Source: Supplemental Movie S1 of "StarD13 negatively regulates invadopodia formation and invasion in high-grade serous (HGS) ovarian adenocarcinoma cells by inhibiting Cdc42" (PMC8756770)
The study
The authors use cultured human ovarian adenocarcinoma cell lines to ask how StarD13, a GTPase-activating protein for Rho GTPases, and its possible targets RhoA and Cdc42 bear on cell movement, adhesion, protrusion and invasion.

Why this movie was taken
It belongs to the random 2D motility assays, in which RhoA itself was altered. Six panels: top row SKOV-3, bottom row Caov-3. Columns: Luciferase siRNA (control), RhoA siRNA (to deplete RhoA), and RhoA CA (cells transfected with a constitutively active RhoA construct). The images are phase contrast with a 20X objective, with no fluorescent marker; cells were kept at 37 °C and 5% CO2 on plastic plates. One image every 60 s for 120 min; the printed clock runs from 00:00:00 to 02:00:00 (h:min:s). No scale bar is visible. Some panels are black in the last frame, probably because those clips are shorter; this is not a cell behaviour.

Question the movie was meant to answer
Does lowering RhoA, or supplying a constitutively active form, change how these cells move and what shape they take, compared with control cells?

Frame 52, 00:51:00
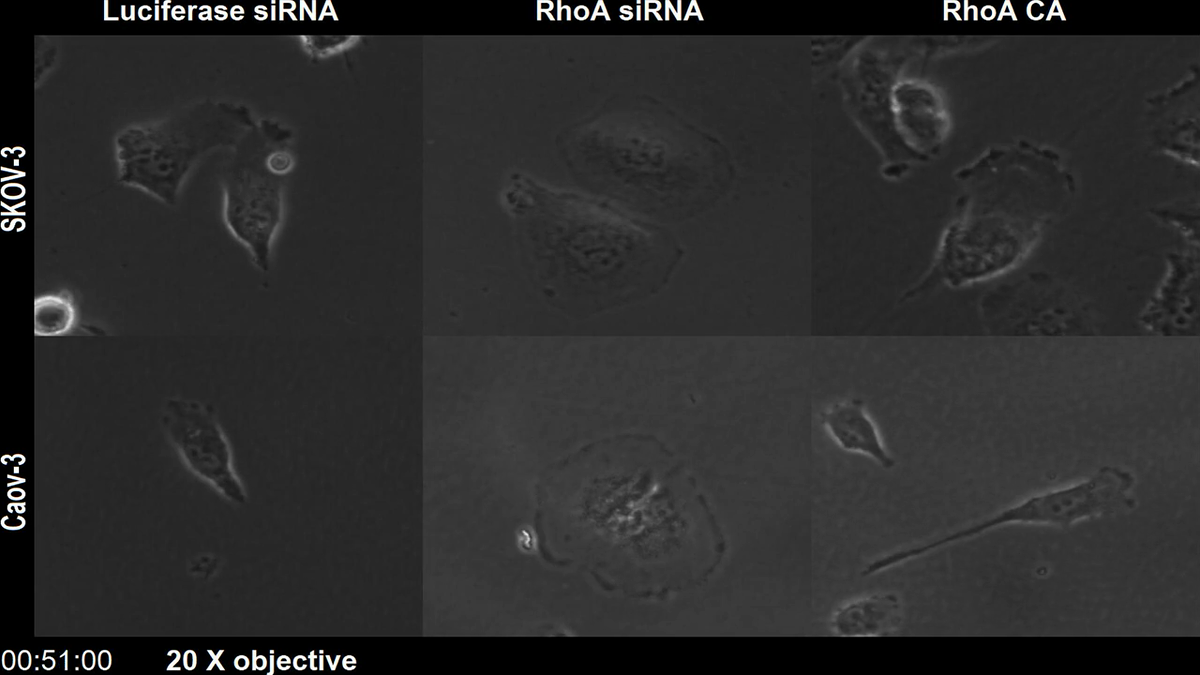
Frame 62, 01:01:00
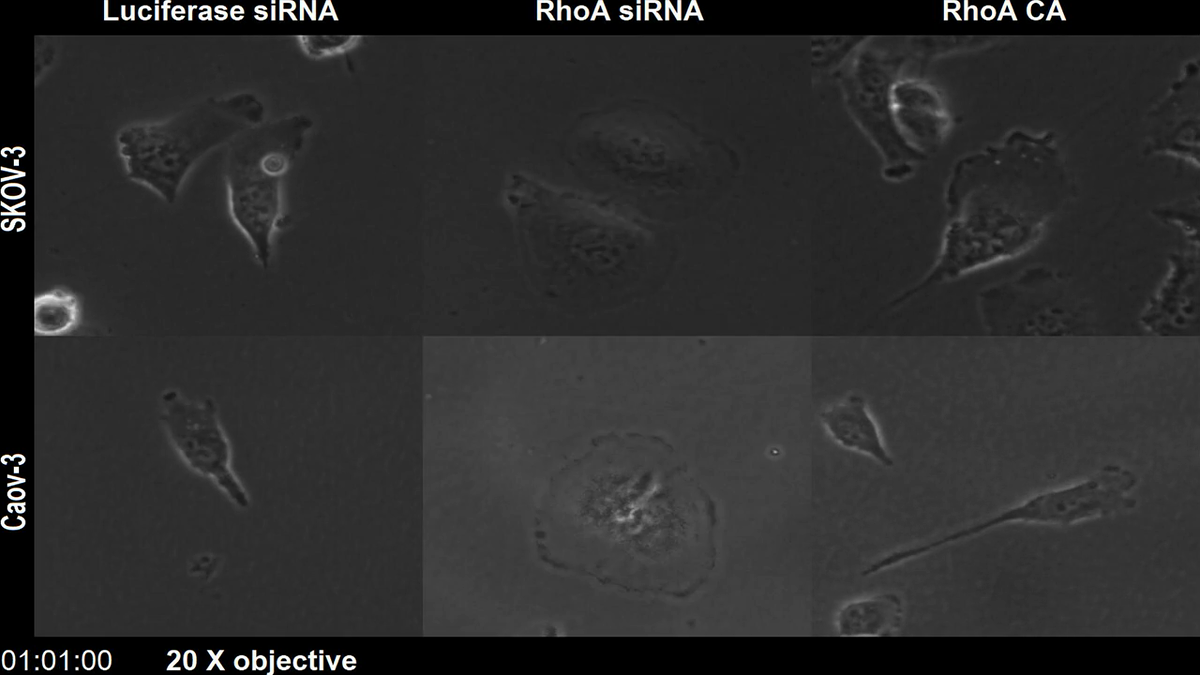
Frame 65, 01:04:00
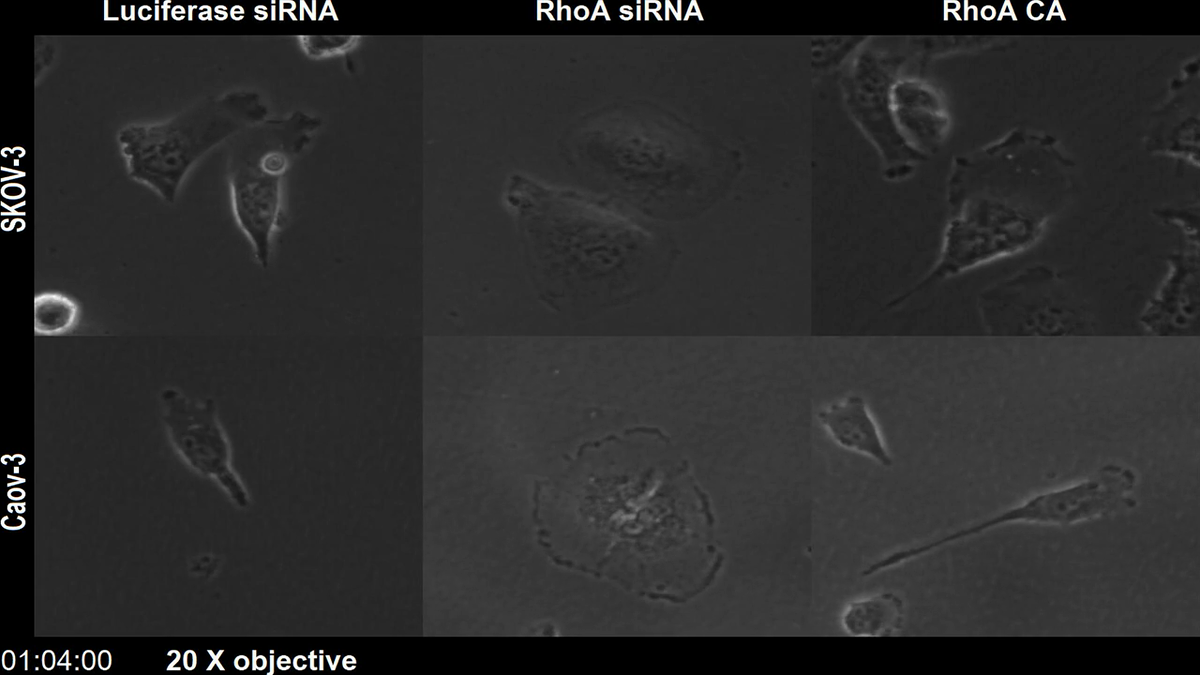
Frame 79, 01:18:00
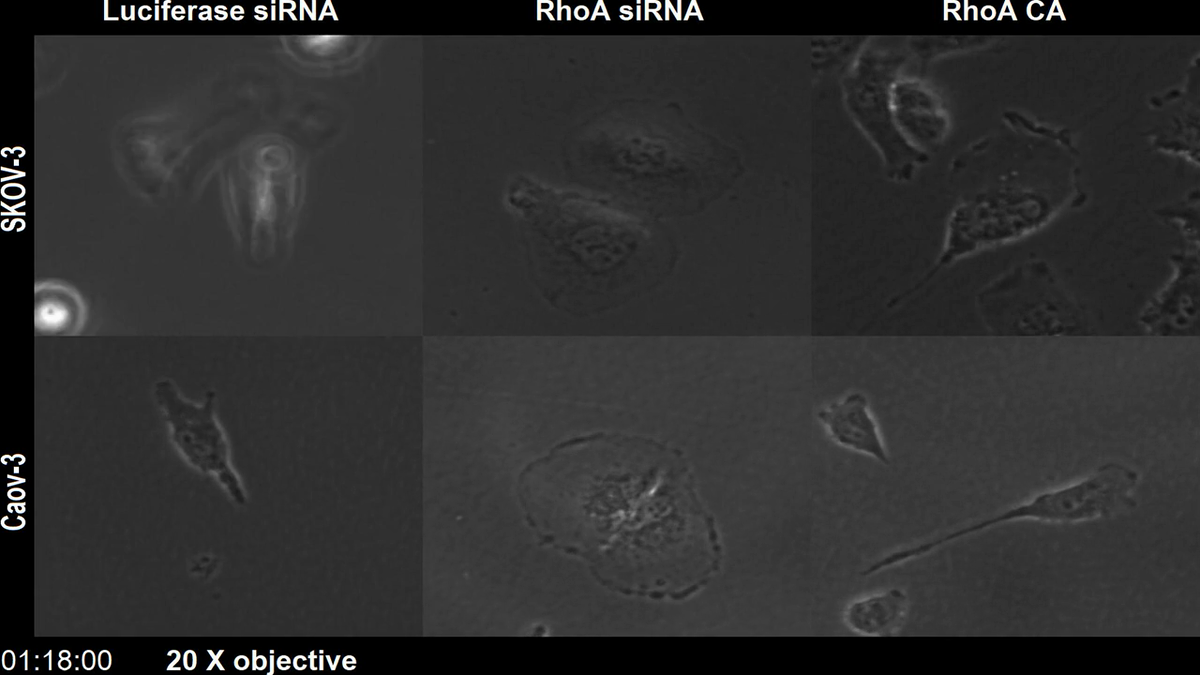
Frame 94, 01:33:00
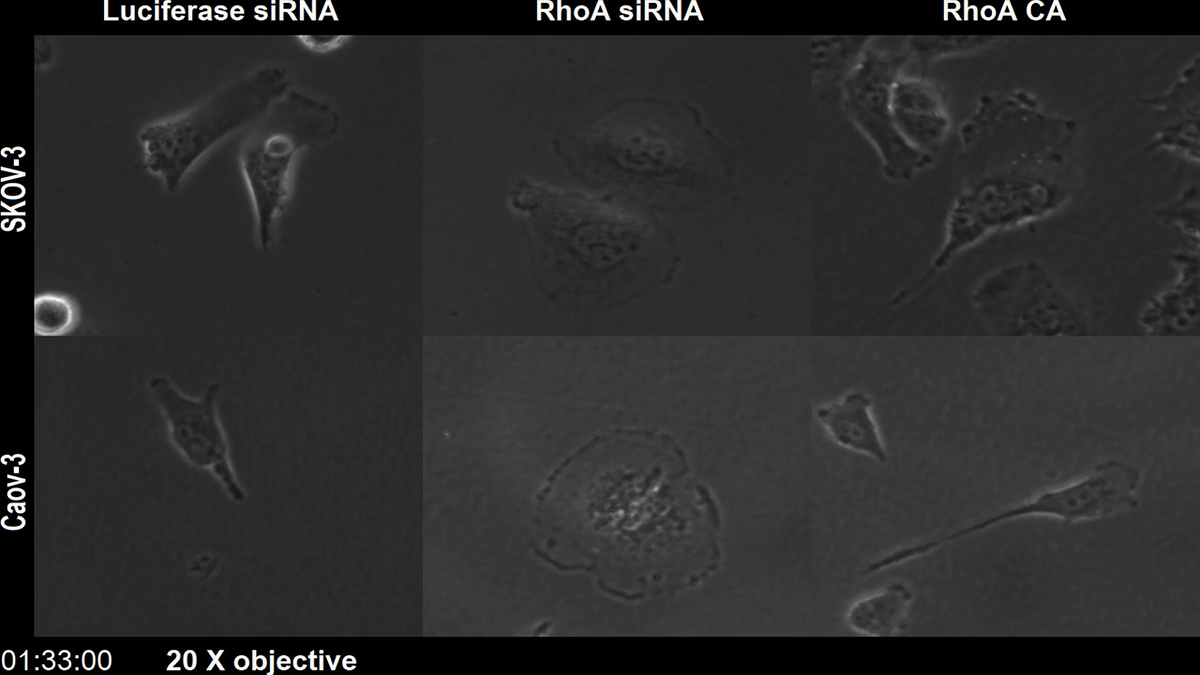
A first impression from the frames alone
Ruffle arcs travel sideways in both directions around the rim and end at the notches. Seen: a thick arc on the flank lobe (frames 67-76) moves to the upper shoulder (79-83) and across the top (86) to the far notch (about 91). An arc at the lower corner thickens at frame 86 and climbs the opposite flank to the same notch (90-94). The disc centre stays put. Established: edge actin can propagate as lateral waves, and contractility normally suppresses competing protrusions. Inference: weak RhoA-driven contractility may leave the edge as an excitable ring, with each wave ending at a cell-cell contact. The stop at a boundary is the unusual part. No control cell has a comparable free circular rim, so the link to RhoA is open.

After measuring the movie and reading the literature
Ruffle waves run around a touching cell pair
In one pair of touching cancer cells treated to lower RhoA, waves of edge ruffling run sideways in both directions around the free rims; three of six end at the points where the cells appear to meet, and three stop short.

This is one object, with no matching control, so what follows cannot say whether lowering RhoA causes it.

The object the first reader called a disc is probably two Caov-3 cells. Thin lines enter from an upper-right and a lower-left notch and meet a bright seam in the granular centre. A single binucleate cell is not excluded, since there is no membrane marker.

Sideways waves are there. Tracing the rim through time gives diagonal tracks in both directions. In the upper cell a dark arc moves clockwise over the top in frames 67-91. In the lower cell an arc starts near the lower-left notch at about frame 72 and runs along the bottom and up the right flank by frame 91. Each covers about 200 pixels of rim, at 8 and 11 pixels per minute. An unguided search finds 18-frame tracks in both directions above all 200 shuffled versions. That test followed a weaker one with a mixed result. Drift is small.

The claimed stop at the notches holds for only part of the tracks. Of six followed, three reach a notch and three stop short; at the upper-right notch the arcs touch it in the frames but their peaks lie some 15-30 degrees away. No dark track continues through. Against this, one band of outward edge motion at frames 40-50 passes the upper-right notch angle, in a period with debris and tracing errors, so a crossing remains possible.

At frame 61 a ruffle in the lower cell splits both ways. Its left branch reaches the lower-left notch near frame 70 and a rightward wave leaves two or three minutes later. It resembles a turn-back, but it is one event of three arrivals, and a new ruffle would look the same at one frame a minute.

Lateral membrane waves are known in many motile cells, and a free-edge wave has no free edge to follow past a contact. ROCK inhibition gives competing lamellipodia elsewhere, so a role for low RhoA is plausible. It is untested here: control Caov-3 is narrow, control SKOV-3 cells are polarized, and the SKOV-3 RhoA siRNA cell measured shows a weak track in one direction only.

The source figure for this experiment plots knockdown and speed, and the passages read do not mention edge waves. Ten searches found no direct match, mostly judged from abstracts. Verdict: real lateral waves, a new case of a known kind. The stop at the contact is partial and the turn-back is a lead only.

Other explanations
1. Independent flickering sites: about 5%. Against: both 18-frame tracks exceed all 200 shuffles and frames show continuous movement. For: the test was chosen after a mixed first result.
2. Focus, brightness or drift: about 2%. Brightness jumps, but local background was removed and granule shift is at most 2.4 px.
3. One binucleate cell with two indentations: about 15%. For: one central granule clump; possible velocity band past a notch. Against: seam lines reach both notches. Waves that stop at a concave edge could then be pinned by shape rather than by contact.
4. Waves that die at random positions, some by chance at notches: not excluded (3 of 6 stop short); compatible with the best explanation without any special stop.
5. True reflection at the contact: about 10-15%. For: arrival at about frame 69-70 and departure 72-73 at the lower-left notch. Against: 1 event; the upper cell waits about 13 min near the same notch; neither arc turned back at the upper-right notch at frame 91; a new ruffle, or collapse of the old one from the notch outward, looks the same at 60 s.
6. RhoA depletion as cause: untested. Control SKOV-3 cells have polarized moving fronts, control Caov-3 is narrow; spread area and doublet state are confounded with treatment.

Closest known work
PMC6705860 (opened in part), nearest: microglial peripheral ruffle waves, described as essentially the lateral membrane waves of Dobereiner et al. 2006 (not opened), which were quantified in several cell types. Same: lateral ruffle waves at a free edge. Left as new: both directions around a RhoA-depleted Caov-3 doublet, with 3 of 6 tracks ending at the apparent contact.
PMC7380942 (opened in part): ROCK inhibition in MDA-MB-231 gives several competing lamellipodia and uncoordinated waves. Differs: drug on ROCK, no contact.
PMC3376739 (abstract only): RhoB-depleted cells are rounded with ruffling around the periphery. Differs: RhoB, no wave tracks in the abstract.
PMC8479871 (title and opening only): membrane curvature pins and guides excitable waves, Dictyostelium; could explain stops at a concave edge.
PMC2851664 (abstract only): Dictyostelium ventral actin waves can change direction.

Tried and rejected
Edge tracker with wrong centre locked to the panel border; redone. Mean-along-line null test was mixed because stationary bright spots dominate; a continuity-based test followed, so its p values are supportive, not confirmatory. One run returned nothing. Rejected: one circular disc; a general rule that waves end at the notches (3 of 6 only); my first wording that nothing crosses the contact, now limited to the dark tracks because of the velocity band at frames 40-50.

